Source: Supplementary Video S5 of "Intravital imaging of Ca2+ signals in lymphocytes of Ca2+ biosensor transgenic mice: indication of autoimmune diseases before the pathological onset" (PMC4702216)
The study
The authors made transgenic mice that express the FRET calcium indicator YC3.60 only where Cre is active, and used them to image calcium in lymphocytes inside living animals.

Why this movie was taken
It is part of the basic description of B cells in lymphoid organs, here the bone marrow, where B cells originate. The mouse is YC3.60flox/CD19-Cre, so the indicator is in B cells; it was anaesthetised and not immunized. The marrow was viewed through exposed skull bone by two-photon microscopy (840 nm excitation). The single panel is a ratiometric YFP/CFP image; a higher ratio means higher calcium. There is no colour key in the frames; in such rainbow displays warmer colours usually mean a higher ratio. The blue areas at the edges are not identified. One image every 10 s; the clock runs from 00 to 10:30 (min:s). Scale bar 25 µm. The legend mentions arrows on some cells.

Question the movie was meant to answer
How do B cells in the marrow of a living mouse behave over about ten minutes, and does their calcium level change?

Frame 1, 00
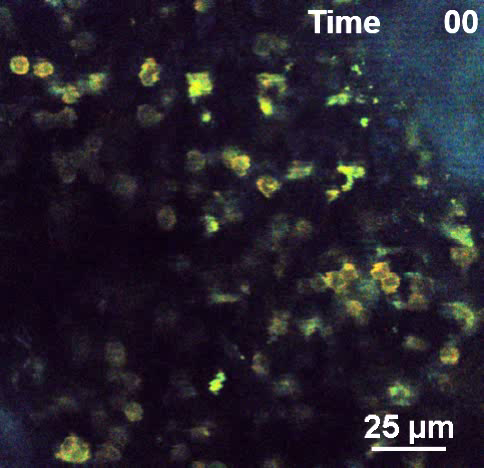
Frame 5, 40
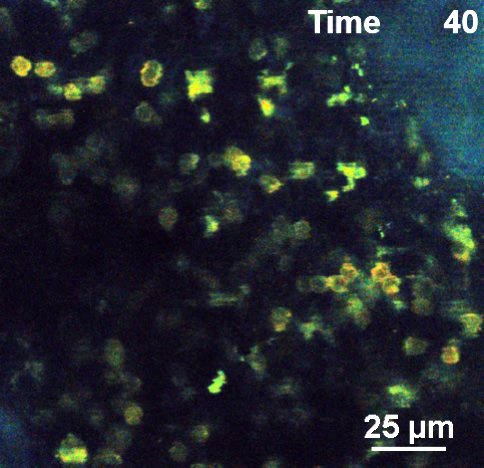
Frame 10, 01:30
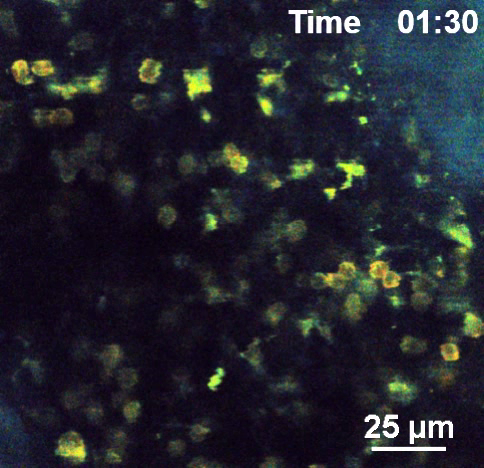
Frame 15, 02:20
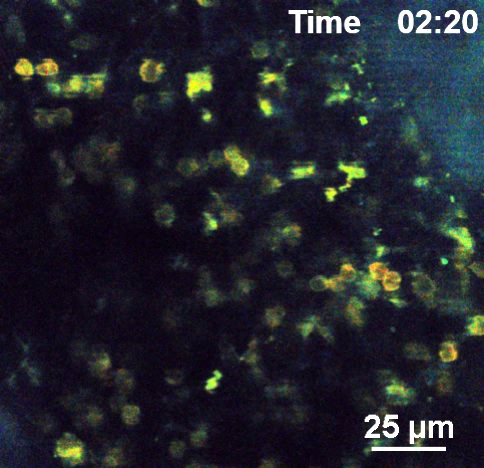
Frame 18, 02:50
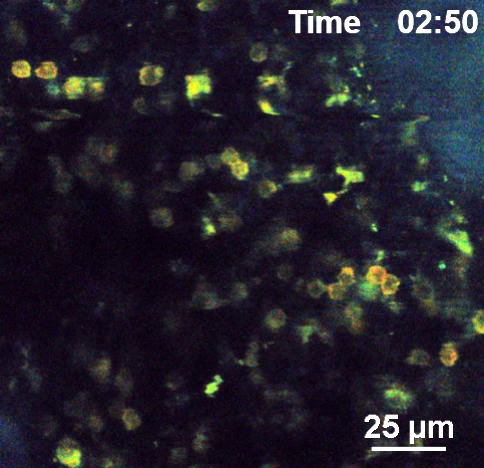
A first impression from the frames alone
The high-ratio B-cell clusters surround a persistent diffuse low-ratio body with process-like extensions. Seen: a hazy low-ratio signal sits between the tight pair and the neighbouring chain in nearly every frame, with small low-ratio extensions toward and away from the bone. About five or six round cells lie around it like a rosette, including the cells with the most sustained high ratio. Its position hardly changes. Established: B-lineage precursors in marrow associate with stromal cells that supply CXCL12 and IL-7. Inference: the haze may be an autofluorescent macrophage or stromal cell acting as a hub, which could explain both the stable clustering and the raised ratio. Mixing in low-ratio light should lower the ratio of adjacent pixels, so bleed-through from the haze is a poor explanation for the high values. Out-of-focus fluorescence remains possible.

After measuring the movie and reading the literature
A dim, still body beside clustered B cells
In the skull marrow of one living mouse, a dim, almost motionless low-ratio body sits among B cells that include the highest-ratio ones in view, but most of the 29 lasting low-ratio bodies counted have no high-ratio cell beside them, so nothing shows that such a body raises a cell's calcium.

The question is whether one blurred low-ratio body in skull marrow acts as a hub that gathers B cells and raises their calcium. Its identity, its depth and any effect of contact cannot be tested here: there is one field, one composite display, no z-stack and no Cre-negative mouse.

What is seen is real. The body appears in 64 of 64 frames and its core moves about 2 µm in ten minutes while the field holds still. Its colour is clearly lower in ratio than the cells beside it. Two to four cells lie within 8 µm, and one of them has the highest ratio of the 64-68 counted in 5 of 6 time blocks. The cells form an open arc, more than chance points give, though the site was picked for its look. The supposed processes are mainly separate green spots, with a faint bridge left.

The wider claim fails its main test. Of 29 lasting low-ratio bodies, 19-25 have no high-ratio cell within 8 µm. Only two, the haze and one at (53,88), have two or more in any block. Cells near such bodies have lower ratio than cells farther away in 5 of 6 blocks, the opposite of the prediction, although spill-over of low-ratio light and nearness to bone may contribute. An earlier shifted-map test found no significant excess of contact, though its first two blocks leaned that way. All three arrowed transient cells are recovered by my measure and lie elsewhere; none of four tested haze neighbours has a transient.

Measurements on the other side remain. The haze's own neighbours are higher than the rest at uncorrected p<0.05 in 5 of 6 blocks, though not once against bright cells only, where two to four neighbours give little power. A second high-ratio group sits by another green body. A rare hub is thus not excluded.

The likeliest reading is a non-B background cell, perhaps an autofluorescent macrophage or stromal cell, beside a small B-cell cluster. That is inferred. Soft edges fit a defocused cell as well. The reader was right that low-ratio light cannot make neighbours look high, but that does not make contact the cause.

The paper reports frequent contacts and transient calcium rises, shows this field in Fig. 4a and plots only three cells; I found nothing about the body in the passages, Figs 1 and 4 or Fig. S3. The supplied movies include no second marrow field. B-lineage contact with marrow stroma is established, still plasma cells have been filmed, and macrophages autofluoresce under two-photon light elsewhere. What is supported is ordinary; what would be new, contact raising baseline calcium, is not supported.

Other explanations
1. Defocused low-ratio YC3.60+ B-lineage cell(s) (about 20%). For: soft edges; one cell moves over it. Against: lower colour than its B-cell neighbours throughout. Blending with low-ratio background could lower it. Needs a z-stack.
2. True stromal or macrophage hub holding B-lineage cells (about 17%), with contact raising calcium about 4% of the total. For: almost static, arc above chance, highest-ratio cells here, a second similar group at (53,88). Against: chosen site, open arc, 2 of 29 bodies, brightness-matched comparison 0/6 blocks significant (2-4 neighbours, low power), field trend opposite, no transients.
3. Scatter from bone or second-harmonic light (about 3%). For: bone is also low-ratio. Against: compact fixed local peak away from the bone edge.
The first reader's mixing argument is sound: low-ratio light cannot create the pair's high values. It shows only that the haze is not their source. Bright high-ratio cells could also be plasma cells, which the paper says carry more YC3.60; over all objects colour barely follows brightness (rho 0.10).

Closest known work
Nearest: PMC6121419 (opened, review): B-lineage/reticular-cell contacts seen by electron microscopy, large pre-BII cells in close contact with galectin-1+ stromal cells, plasma cells touching CXCL12+ perisinusoidal stroma. Same: B-lineage cells on stromal cells. Differs: marker-identified; no live calcium. Left as new: a raised calcium baseline on such contact, which this movie does not support.
PMC4702216 (opened, source): same field; contacts and transient calcium; no hub.
PMC11466647 (opened): CD19-fate-mapped marrow filmed live, non-migratory (about 0.2 µm/min) and motile plasma cells. Differs: no FRET calcium, no central body.
PMC8093439 (opened): two-photon NAD(P)H/FAD autofluorescence of macrophages in vivo. Differs: skin and tumour.
PMC7408492 (abstract only): stromal contact activates PI3K in plasma cells ex vivo. Differs: no calcium imaging.

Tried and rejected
Rejected: drift or repeated frames; field-wide colour flicker (haze v distant green body r=0.16); calcium events in haze or neighbours (none above z 5, positive control 3/3). First segmentation merged pair and haze and took in arrows and text, and its ratio-distance correlations (-0.10, -0.03, +0.10) had no consistent sign; the better one with lasting bodies gives a positive trend. A check's masks let cell edges count as low bodies, so a check is preferred. I earlier called two bright cells isolated: they are far from this haze, but other low components lie 5.7-7.9 and 1.1-6.5 µm from them; that comparison is withdrawn. A check failed (syntax) and was rerun as a check. Gradient anisotropy gives no scan artefact in the haze (0.88).

